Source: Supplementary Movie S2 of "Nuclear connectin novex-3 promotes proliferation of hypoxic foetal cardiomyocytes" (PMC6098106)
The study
The authors isolate cardiomyocytes from the ventricles of foetal mice, culture them, and ask where novex-3 is found in these cells and whether it has a role in their proliferation, using knockdown, overexpression, imaging and mechanical tests.

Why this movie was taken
To follow a tagged piece of novex-3 over time in living cells, including during cell division. The cells (embryonic day 16) express two proteins from baculovirus: novex-3-Nterm, the N-terminal fragment covering connectin exons 1 to 6, tagged with EGFP (green), and sarcomeric α-actinin tagged with mCherry (red), which marks cardiomyocytes and their sarcomeres. Green and red are merged in a single panel, so strong overlap looks yellow; there is no bright-field layer. Wide-field fluorescence, one frame every 28 min; the printed clock (hours:minutes) runs from 0:00 to 40:36. White arrows are added by the authors. Scale bar 50 µm.

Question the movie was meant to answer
Where in the cell is the novex-3 fragment, and does its distribution change over time, including during any cell division?

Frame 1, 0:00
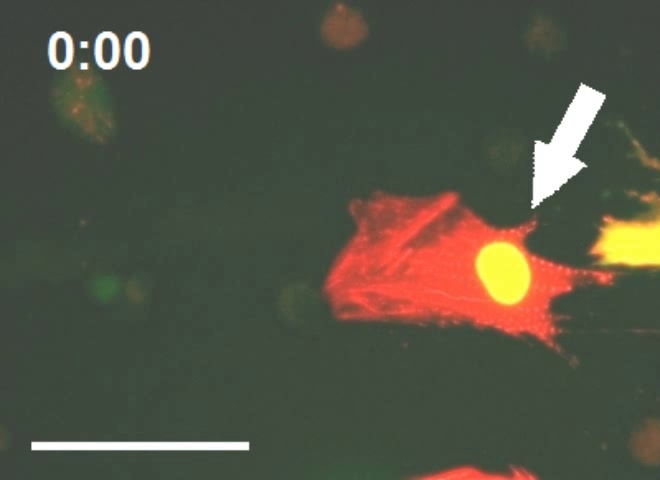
The arrowed foetal ventricular cardiomyocyte is in interphase, spread on the dish, with the novex-3 fragment concentrated in its single, smooth, oval nucleus. Foetal cardiomyocytes both contract and still divide. α-Actinin cross-links actin at Z-discs, and connectin's N-terminus is normally anchored there, so a Z-disc pattern might have been expected for novex-3-Nterm. Instead, EGFP strongly overlaps mCherry over the nucleus, while α-actinin-mCherry dominates the cytoplasm. The nuclear signal is saturated, so a weaker cytoplasmic or Z-disc pool of the fragment cannot be excluded. The mCherry contribution there may come partly from cytoplasm above and below the nucleus in wide field.

α-Actinin lies along fibres in the broad end of the cell and in rows of small dots near the tapered processes, probably Z-bodies or young Z-discs of assembling myofibrils. A neighbouring cell is bright in both channels throughout its visible part, probably because it expresses more of both proteins or is thicker there.

The movie tests whether this nuclear pool persists. If the cell enters mitosis, its nuclear envelope should break down, revealing whether the fragment stays with chromosomes or disperses, and whether it returns to daughter nuclei. Because this is an overexpressed fragment, its location need not match that of full-length novex-3.

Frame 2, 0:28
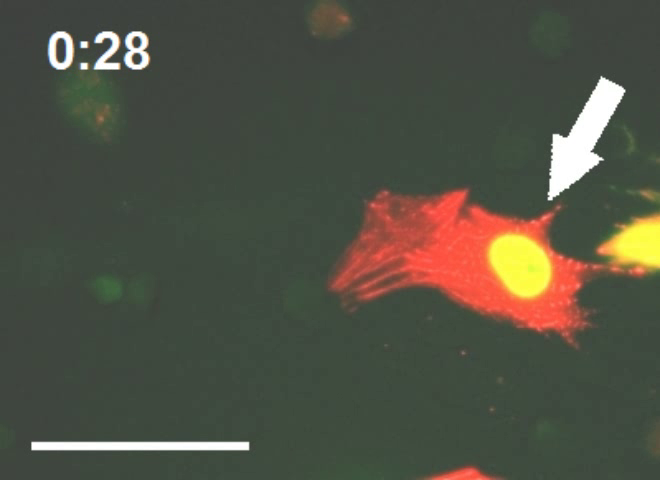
The cardiomyocyte is remodelling its adhesions and shifting toward its neighbour while staying in interphase. The nucleus has moved about 4 µm in that direction, and the thin process has lengthened to reach the neighbour's edge, though a junction cannot be judged. The far end has barely moved. It is probably still held by adhesions, while the cell margin between them has pulled in by several micrometres to form a concave arc. α-Actinin now lies in separate strands converging on that far tip, consistent with actin bundles under tension. Actomyosin contraction after local adhesion loss would explain this, but tension was not measured here.

The novex-3 fragment remains nuclear despite this reshaping, and no Z-disc pool has become visible. A small spot within the nucleus now has relatively less mCherry than EGFP. It could be a nucleolus or less α-actinin signal over that point, and saturation prevents a firm reading. The smooth oval nucleus gives no sign of mitosis.

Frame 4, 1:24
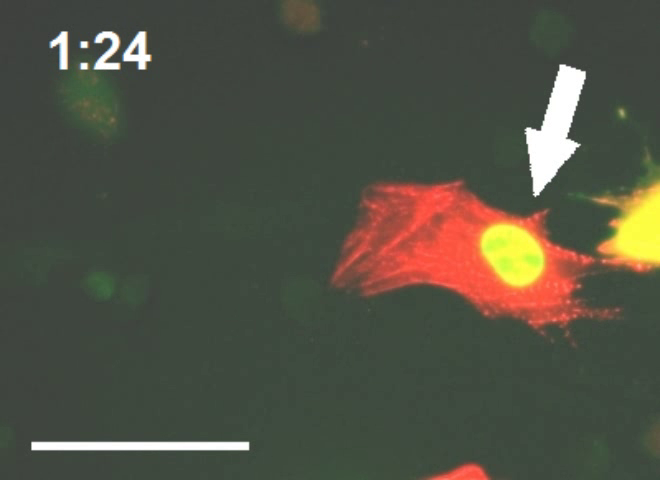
The cardiomyocyte stays in interphase, and its nuclear interior is now readable: three patches with relatively less mCherry have emerged within the smooth oval and kept their arrangement. They could be nucleoli, but the bright-field version of this recording shows one main phase-dark nucleolus, and the patches match it only loosely, so gaps in α-actinin above or below the nucleus are as likely. Patchiness inside the outline also suggests that part of the mCherry-channel signal may come from the nucleus itself, as nuclear α-actinin-mCherry or EGFP bleed-through. If it is bleed-through, novex-3-Nterm may be unevenly spread, a dip that clipped EGFP would hide. The fragment remains predominantly nuclear, with no visible shift to Z-discs.

Meanwhile the cell keeps reshaping while its far tip stays anchored. α-Actinin has reorganised into diagonal bundles across the broad end, and beaded processes beneath the neighbour have lengthened by roughly 7 µm, probably as actin-driven protrusions form new adhesions. The neighbour extends a thin process carrying EGFP, so in that cell the fragment is evidently not confined to the nucleus.

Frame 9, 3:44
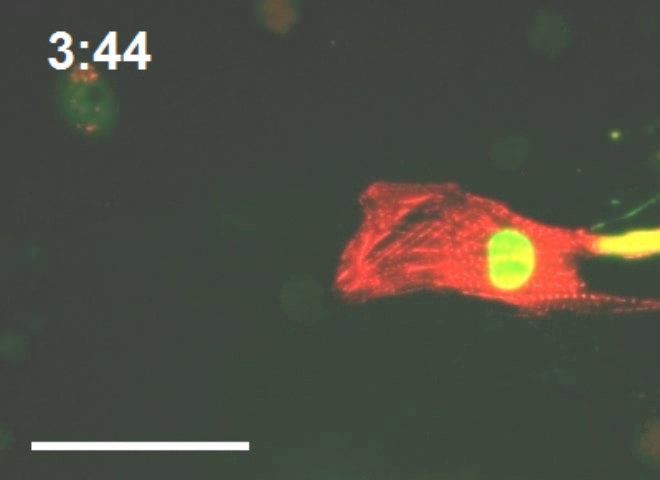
The cardiomyocyte is consolidating its front while remaining in interphase. The scattered short protrusions at its lower front have given way to one long process that runs beyond the field. α-Actinin sits along it in a regular row of dots roughly 2 µm apart, as expected of Z-bodies or young Z-discs in an aligning myofibril. The neighbour has narrowed into a strap whose end now abuts the cell's other process. Mutual pulling through a new junction could explain this, but neither force nor a junction is shown. The far end has barely shifted, so it is probably still anchored.

The nucleus has turned more upright and looks narrower, probably through rotation and cytoskeletal squeezing. Its three mCherry-poor patches now appear as two broad ones. The bright-field version shows one main nucleolus throughout, so this is more likely a change in overlying α-actinin or viewing angle than nucleolar fusion. The outline stays smooth, so there is no sign of mitosis. The novex-3 fragment remains nuclear, and the newly aligned α-actinin dots show no obvious EGFP, though a weak pool could be hidden in the merge.

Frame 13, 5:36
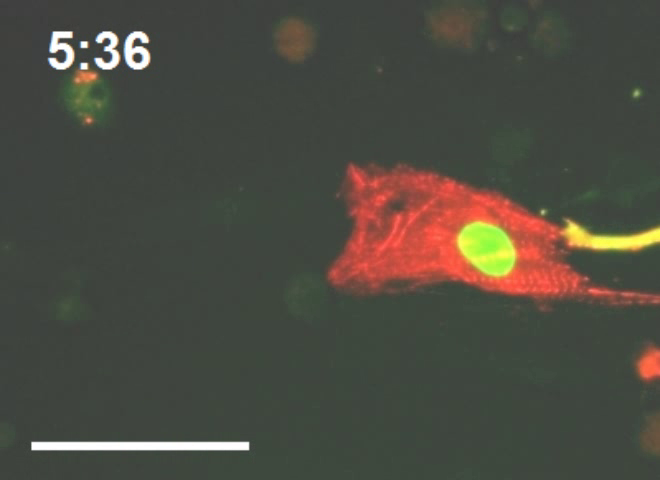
The cardiomyocyte, still in interphase, is converting part of its α-actinin into ordered myofibrils while it reshapes. Where its cytoplasm narrows into the long process, the single dotted row has been joined by neighbouring rows, and their dots line up side by side into short cross-bands less than 2 µm apart. This is probably lateral registration of young myofibrils. In the broad end, the long diagonal bundles shorten and thin by the end, while the upper corner extends about 6 µm and the margin between the corners bows inward, as expected of contraction between two adhesions. The nucleus shifts a similar distance toward that end, followed by the neighbour's thinned tip, so the cells may be mechanically linked.

The nuclear outline tilts more than its mCherry-rich band, so it probably deforms as well as rotates. The mCherry-poor areas now fill most of the nucleus, which weakens my nucleolus reading; the band could be a nuclear fold or overlying α-actinin. The novex-3 fragment stays nuclear, without obvious EGFP on the new striations.

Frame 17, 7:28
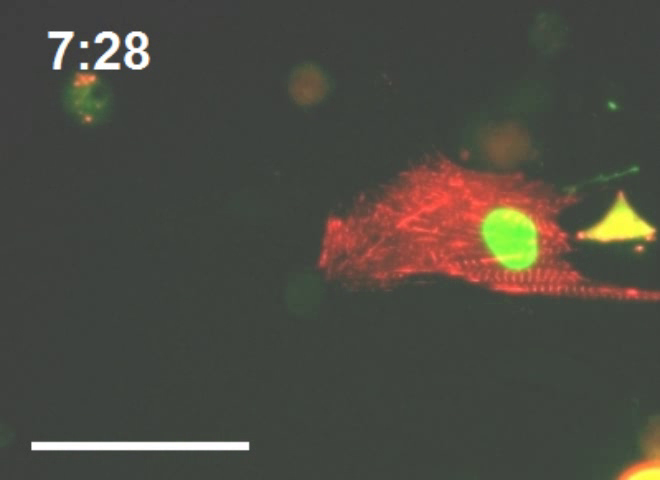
The cardiomyocyte releases one of its two anchors while its myofibrils continue to mature in interphase. The upper corner of the broad end gives way first, by 6:04. The shoulder it leaves then slides steadily toward the nucleus, while the far edge narrows and holds. This fits adhesion loss followed by actomyosin recoil. The short α-actinin streaks fringing that shoulder are probably small actin bundles at new or retracting edges. The nucleus moves about 6 µm back toward the process, probably drawn by the rebalanced tension.

The α-actinin cross-bands sharpen into a wider ladder at roughly 2 µm spacing, running beneath the nucleus and into the process. The mCherry-rich band across the nucleus now continues as a cytoplasmic fibre, so it is probably a myofibril crossing over or under the nucleus, not intranuclear structure.

The neighbour loses its strap and becomes a compact triangle with a small gap to the cardiomyocyte, weakening my suggestion of a mechanical link. It could be a shrunken cell or a severed fragment. The novex-3 fragment stays nuclear, with no obvious EGFP on the clearer Z-bands.

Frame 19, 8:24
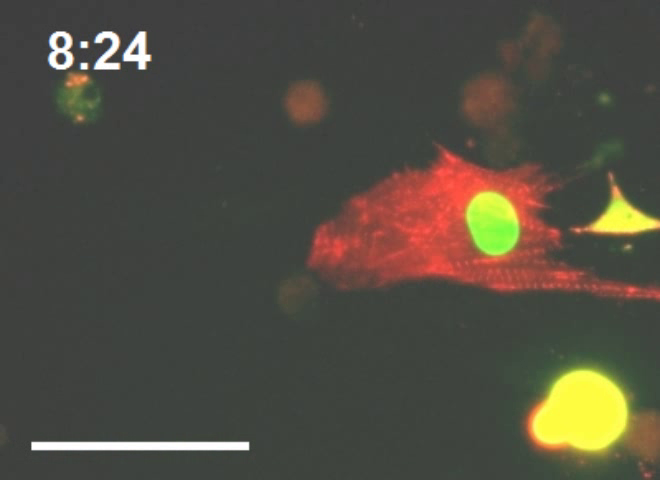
The cardiomyocyte remains in interphase while its nucleus moves off the myofibril ladder. The nucleus slides about 3–4 µm toward the upper shoulder, allowing for field drift, and now sits clear of the fibre that had crossed its lower half. This supports the reading of that band as a myofibril lying over or under the nucleus. Changing cytoskeletal tension probably drives the shift.

α-Actinin cross-bands persist under the nucleus, but the discrete streaks in the broad end give way to a more diffuse signal as its jagged margin smooths. Actin bundles may be disassembling or the cell thickening, though slight defocus could also blur them. The novex-3 fragment stays nuclear, with no obvious EGFP on the ladder.

A rounded, roughly 18 µm body, very bright in both channels, moves in below and acquires a side lobe. It is probably a loosely attached or dying cell with a bleb; saturation hides any nucleus or chromosomes, so this cannot be called division.

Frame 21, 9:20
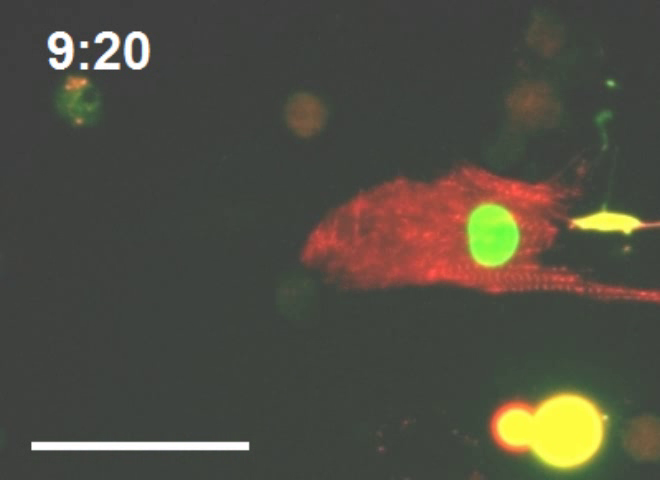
The cardiomyocyte stays in interphase and trims its upper edge while keeping its myofibrils. The spike on the shoulder pulls in, and the blunt far end, briefly ragged with α-actinin-poor gaps, smooths into a taper. Adhesion turnover with local retraction and re-spreading would explain both. Fine α-actinin fibres now reach out from the corner nearest the neighbour.

The nucleus turns upright and settles back about 2 µm toward the α-actinin ladder, partly reversing its earlier move, so it is probably responding to shifting forces rather than travelling. A shallow notch on one side suggests a local indentation or fold, but the envelope otherwise looks smooth. Novex-3-Nterm remains nuclear, with no obvious EGFP on the ladder.

The neighbour's upper arm shrinks to an EGFP-containing thread as its triangle collapses into a spindle, probably leaving a retraction fibre after losing that anchor. The rounded body's lobe enlarges behind a clearer neck. The unequal sizes favour blebbing, though saturation still hides any chromosomes.

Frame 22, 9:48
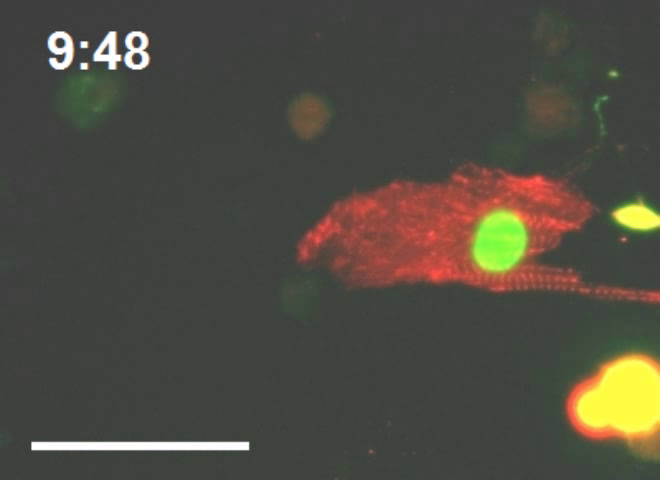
The cardiomyocyte, still in interphase, re-extends the corner facing its neighbour while its margin nearer the ladder stays indented. Where only fine fibres reached out before, there is now a broad lobe advanced by roughly 6–8 µm, probably actin-driven spreading stabilised by new adhesions. Faint, closely spaced α-actinin cross-bands also appear beside the nucleus, outside the established ladder, so another young myofibril may be registering there, although sharper focus could have revealed existing ones. The sharper puncta in the broad end suggest defocus contributed to the earlier diffuse signal.

The nucleus settles about 2 µm closer to the ladder and loses its notch, so that dent was transient. Novex-3-Nterm stays nuclear, with no obvious EGFP on either set of bands.

The neighbour's spindle withdraws by roughly 8–10 µm, leaving its EGFP-containing thread kinked and apparently detached, as expected of a retraction fibre losing tension. The rounded body moves about 18 µm, supporting loose attachment. Its lobe remains smaller and its neck broadens, so division is still not shown.

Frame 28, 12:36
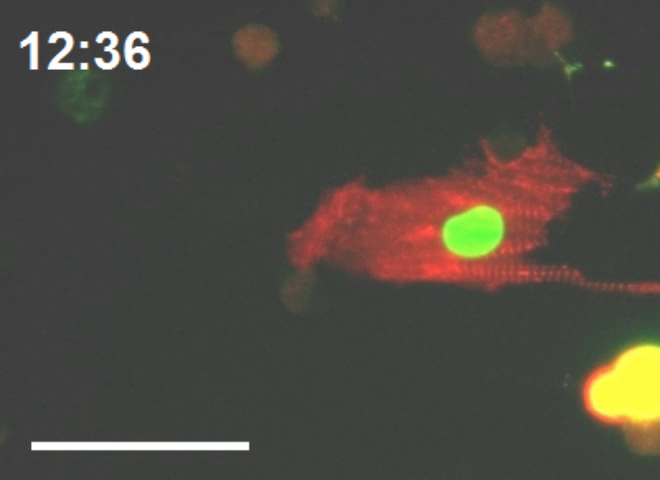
The cardiomyocyte, still in interphase, spreads on the side facing its neighbour and builds more striated myofibrils there. Its new lobe first frays into α-actinin fibres, then fans into spikes reaching about 8 µm further, while the margin between lobe and process bows inward. This fits actin-driven protrusion, with adhesions at the spikes anchoring bundles under tension. Beside the nucleus, the faint cross-bands become several aligned rows and extend into the lobe. Their persistence through successive frames supports real registration, not merely refocusing.

The nucleus turns from upright to lengthwise and slides about 5–6 µm away from the process, clear of the ladder. Pulling or crowding by the new bundles could do this. Its rim flattens on one side but stays continuous, and novex-3-Nterm remains nuclear, with no obvious EGFP on either set of Z-bands.

The neighbour's body withdraws until only its end remains at the edge of view, and by 11:40 it trails a thin EGFP-containing process, probably a retraction fibre. The rounded body's lobe still has not separated after about four hours, which argues further against cytokinesis.

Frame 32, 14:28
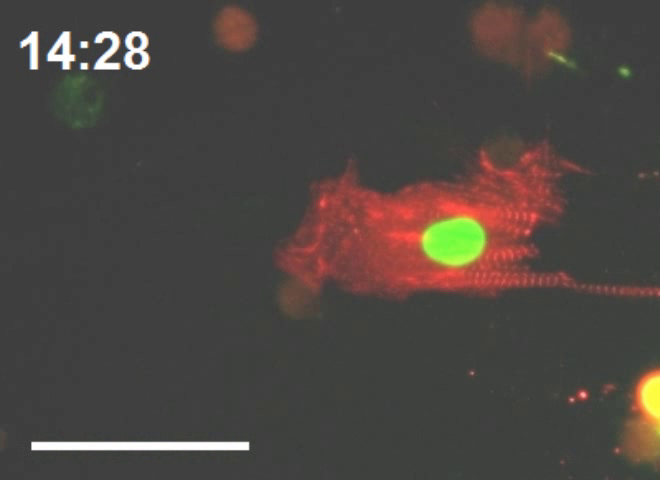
The cardiomyocyte, still in interphase, re-spreads its far end while consolidating the striated bundles facing its neighbour. The blunt far end fans into a ragged, two-cornered edge with a new spike and curved α-actinin fibres, probably from renewed protrusion and adhesion after its earlier retraction. On the opposite side, the lobe's outer tip draws back by about 5 µm. Below it, the margin between bundles recedes, leaving short striated fingers. Their α-actinin cross-bands persist as these edges move, so the myofibrils evidently tolerate remodelling around them.

The nucleus shifts another 4 µm or so toward the far end, while the kink where the process begins moves only about 1 µm. The nucleus is therefore moving within the cell more than the cell body is being dragged. The nuclear outline stays smooth and slightly elongated. Novex-3-Nterm remains nuclear, with no obvious EGFP on the Z-bands.

By 14:00 only one round, bright part of the blebbed body remains in view, and mCherry-bearing specks appear nearby. Shedding by a dying cell is plausible, but the field edge hides whether its lobes separated.

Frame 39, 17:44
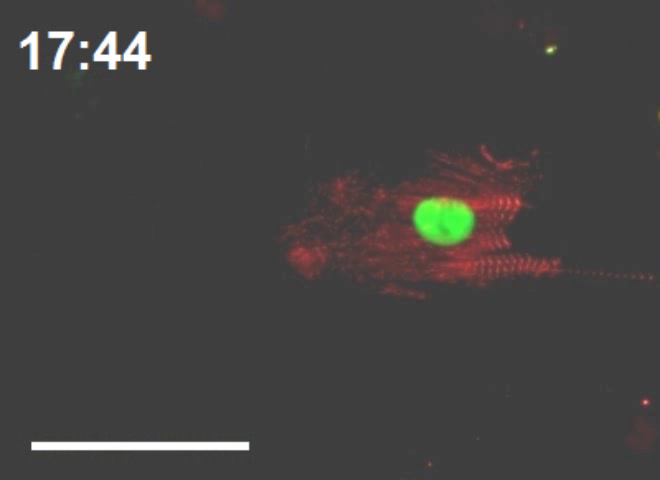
The cardiomyocyte remains in interphase, trimming the side that faced its neighbour while keeping its striated bundles. The lobe's outermost spike withdraws by 14:56, and the ragged fingers below it retract into a smooth concave margin strung between the upper bundle and the ladder. This fits local adhesion loss, with tension carried by the remaining bundles. The long process also thins, yet keeps its row of α-actinin dots.

Allowing for drift, the nucleus shifts about 3 µm toward the upper bundle. Its facing side flattens, and α-actinin bands overlie that rim, so the myofibril probably presses on or crosses it.

With less haze and saturation now, a few EGFP-poor patches appear inside the nucleus. The lower one lies over a phase-dark body in the bright-field version, so it is probably a nucleolus; the others may be folds or overlying fibre. Novex-3-Nterm stays nuclear, without obvious EGFP on Z-bands. Cytoplasmic α-actinin haze and EGFP brightness both fall within this one frame, so a change of focus or exposure is likelier than loss of either protein.

The neighbour's EGFP-containing thread collapses to a punctum, probably a retraction-fibre remnant.

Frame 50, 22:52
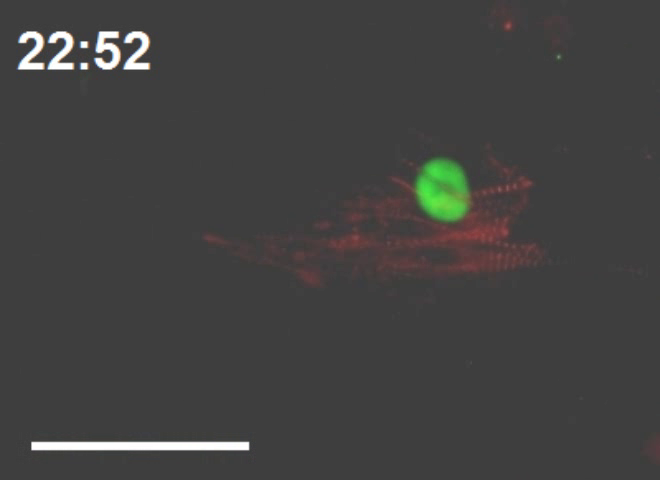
The cardiomyocyte stays in interphase and elongates away from its long process. Its far end sharpens and advances by about 18 µm, faster before 20:32 than after. α-Actinin gathers along the new edge and into lengthwise bundles, as expected of protrusion stabilised by adhesion. At the opposite end, the ladder keeps its cross-bands and retreats only slightly, while the process's dotted row fades.

The nucleus turns from lengthwise to upright and shifts about 8 µm to the cell's upper side, clear of the ladder. It is briefly waisted where the upper bundle crosses it at 19:36. As that bundle narrows toward a single tilted row, an EGFP-poor, α-actinin-bearing groove appears across the nucleus by 21:28, in line with fibres on both sides. The bright-field version shows a dark line at the same place, separate from the nucleolus. A myofibril is therefore probably indenting the nucleus, so this line is not a nucleolus.

Novex-3-Nterm remains nuclear without visible leakage or obvious EGFP on Z-bands. Nuclear EGFP dims together with α-actinin, so focus, exposure or bleaching is likelier than selective loss of either protein.

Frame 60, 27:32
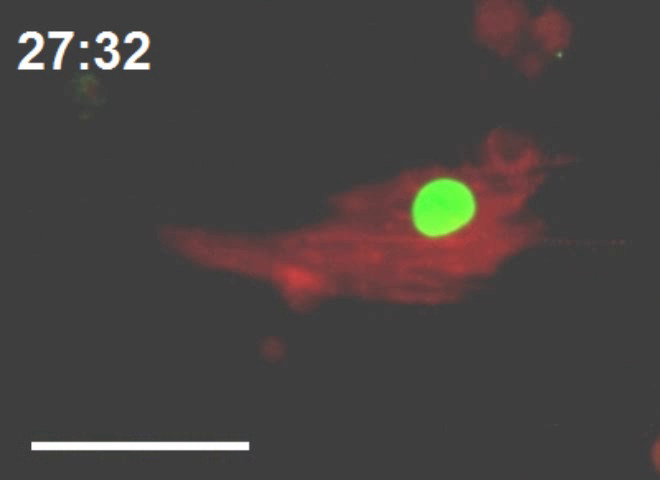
The cardiomyocyte, still in interphase, frees its nucleus from the overlying myofibril. The groove stays near the upper bundle as the nucleus slides 4–5 µm toward the lengthwise bundles, so it passes to the nucleus's upper corner by 25:12 and is gone by 26:08. The nucleus then rounds, as expected when local compression is relieved. This supports indentation or masking by a fibre. A small EGFP-poor spot that persists away from the groove coincides with the phase-dark nucleolus in the bright-field version, so the fragment's signal is probably lower there.

The far tip advances roughly 10 µm, more than half of it after 26:08, and broadens, probably through renewed protrusion. α-Actinin cross-bands persist where the process begins, and several striated rows appear around the nucleus. Near the upper corner, α-actinin curls into a ring about 12 µm across. In bright field a rounded, phase-bright cell sits exactly there, so the cardiomyocyte's edge is probably wrapping around or beneath it.

The process's dotted row and cytoplasmic α-actinin both return, so their earlier dimming was probably focus or exposure. Novex-3-Nterm remains nuclear; its brighter signal could reflect focus, accumulation or a thicker nucleus. The smooth outline shows no sign of mitosis.

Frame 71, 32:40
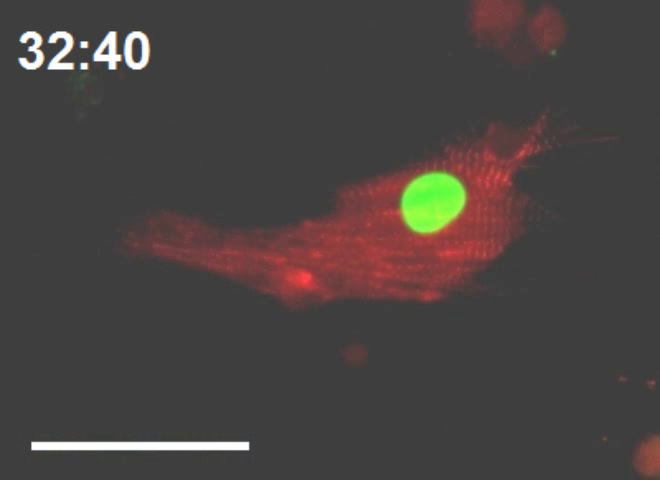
The cardiomyocyte, still in interphase, carries a broad set of sarcomere-like myofibrils while shifting its attachments. α-Actinin cross-bands about 2 µm apart flank the nucleus and run into the upper corner. They sharpen at 29:52, blur with haze, then reappear in similar places by 32:40. Focus probably explains the flicker, so this is not disassembly and rebuilding.

The cell loses its old dotted process, which fades by 29:24 and stays undetected even when the Z-bands are sharp, suggesting retraction or extreme thinning. Nearby, the corner that curls around the rounded cell draws out along it into a striated spike with a longer thin fibre, which may take over as an anchor. The opposite tip broadens and advances about 7 µm, mostly after 30:48, as expected of renewed protrusion.

The nucleus stays almost in place and becomes a smooth, tilted oval. Novex-3-Nterm remains nuclear. The low-haze view at 29:52 shows no obvious EGFP on crisp Z-bands, and the EGFP channel viewed alone shows none there either, the strongest evidence yet against a large Z-disc pool. A pool below the display floor could still be missed.

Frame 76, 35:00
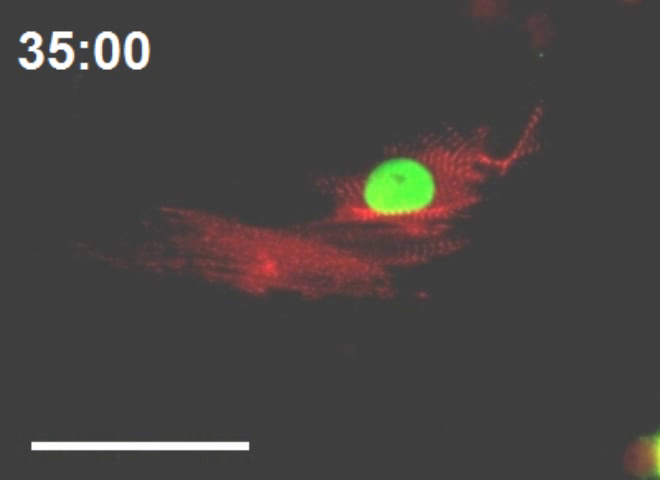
The cardiomyocyte, still in interphase, pulls in around its nucleus while its far arm keeps extending, so its cytoplasm thins between two domains. A cleft opens along the upper margin by 33:36, beside an elongated unlabelled cell. By 35:00 the edge nearest the old process has receded about 8–11 µm, leaving separate striated strands, as expected of adhesion loss and recoil with myofibrils still bearing load. In bright field, gaps open between unlabelled cells next to that edge, so their movement may contribute. The striated spike stays fixed at its tip and looks stretched, while α-actinin still curves around the rounded cell at its base. The arm's tip advances a similar distance as a fine α-actinin fibre. The dark gaps may be thin cytoplasm in a low-haze view, and one smooth nucleus rules out reading this as cytokinesis.

The nucleus shifts about 5 µm toward the arm, mostly after 34:32, and flattens against a striated α-actinin bundle that probably presses on it. An EGFP-poor spot persists within it from 34:04 and overlies a phase-dark body, so it is probably a nucleolus. Novex-3-Nterm remains nuclear, with no obvious EGFP on the crisp Z-bands.

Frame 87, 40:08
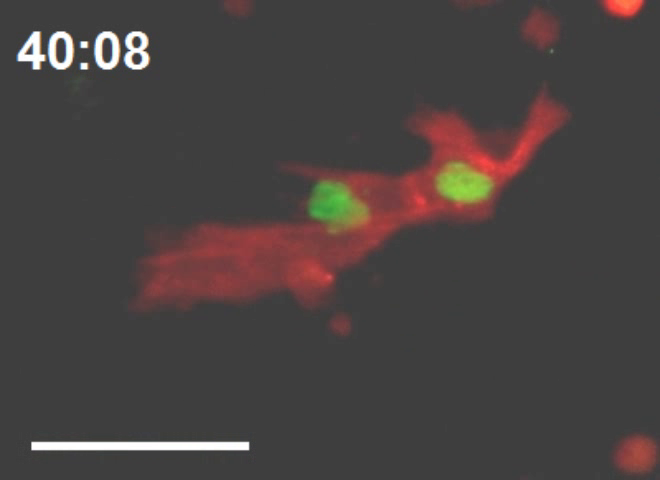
The cardiomyocyte has divided its nucleus, and the novex-3 fragment left and returned with the nuclear envelope. Its far arm withdraws about 13 µm between 37:20 and 38:16, while a single nucleus still holds EGFP. By 38:44 EGFP fills the cytoplasm. By 39:40 it marks two smaller nuclei about 28 µm apart, and by 40:08 they are roughly twice as bright while cytoplasmic EGFP has almost gone. Envelope breakdown and re-import would explain this, with loss and first return inside 84 minutes. Two similar-sized nuclei argue against rupture in a dying cell, and their weaker signal probably reflects sharing.

At 39:12 no bright chromosome-like pattern appears. Instead, an EGFP-poor patch lies in one lobe and a fainter one about 20 µm away. Separated chromosomes excluding the fragment could cause this, but vesicles could too.

α-Actinin is mottled and unstriated at 39:12, though earlier haze weakens the timing. In neonatal rat cardiomyocytes, Z-disc disassembly accompanies envelope breakdown [PMC4467976]. The cell then re-spreads without fully rounding. A bridge still about 12 µm wide joins the nuclei, with no narrowing from 39:40 to 40:08 and an α-actinin spot near its waist, so cytokinesis is not shown; delayed abscission or binucleation are both possible.

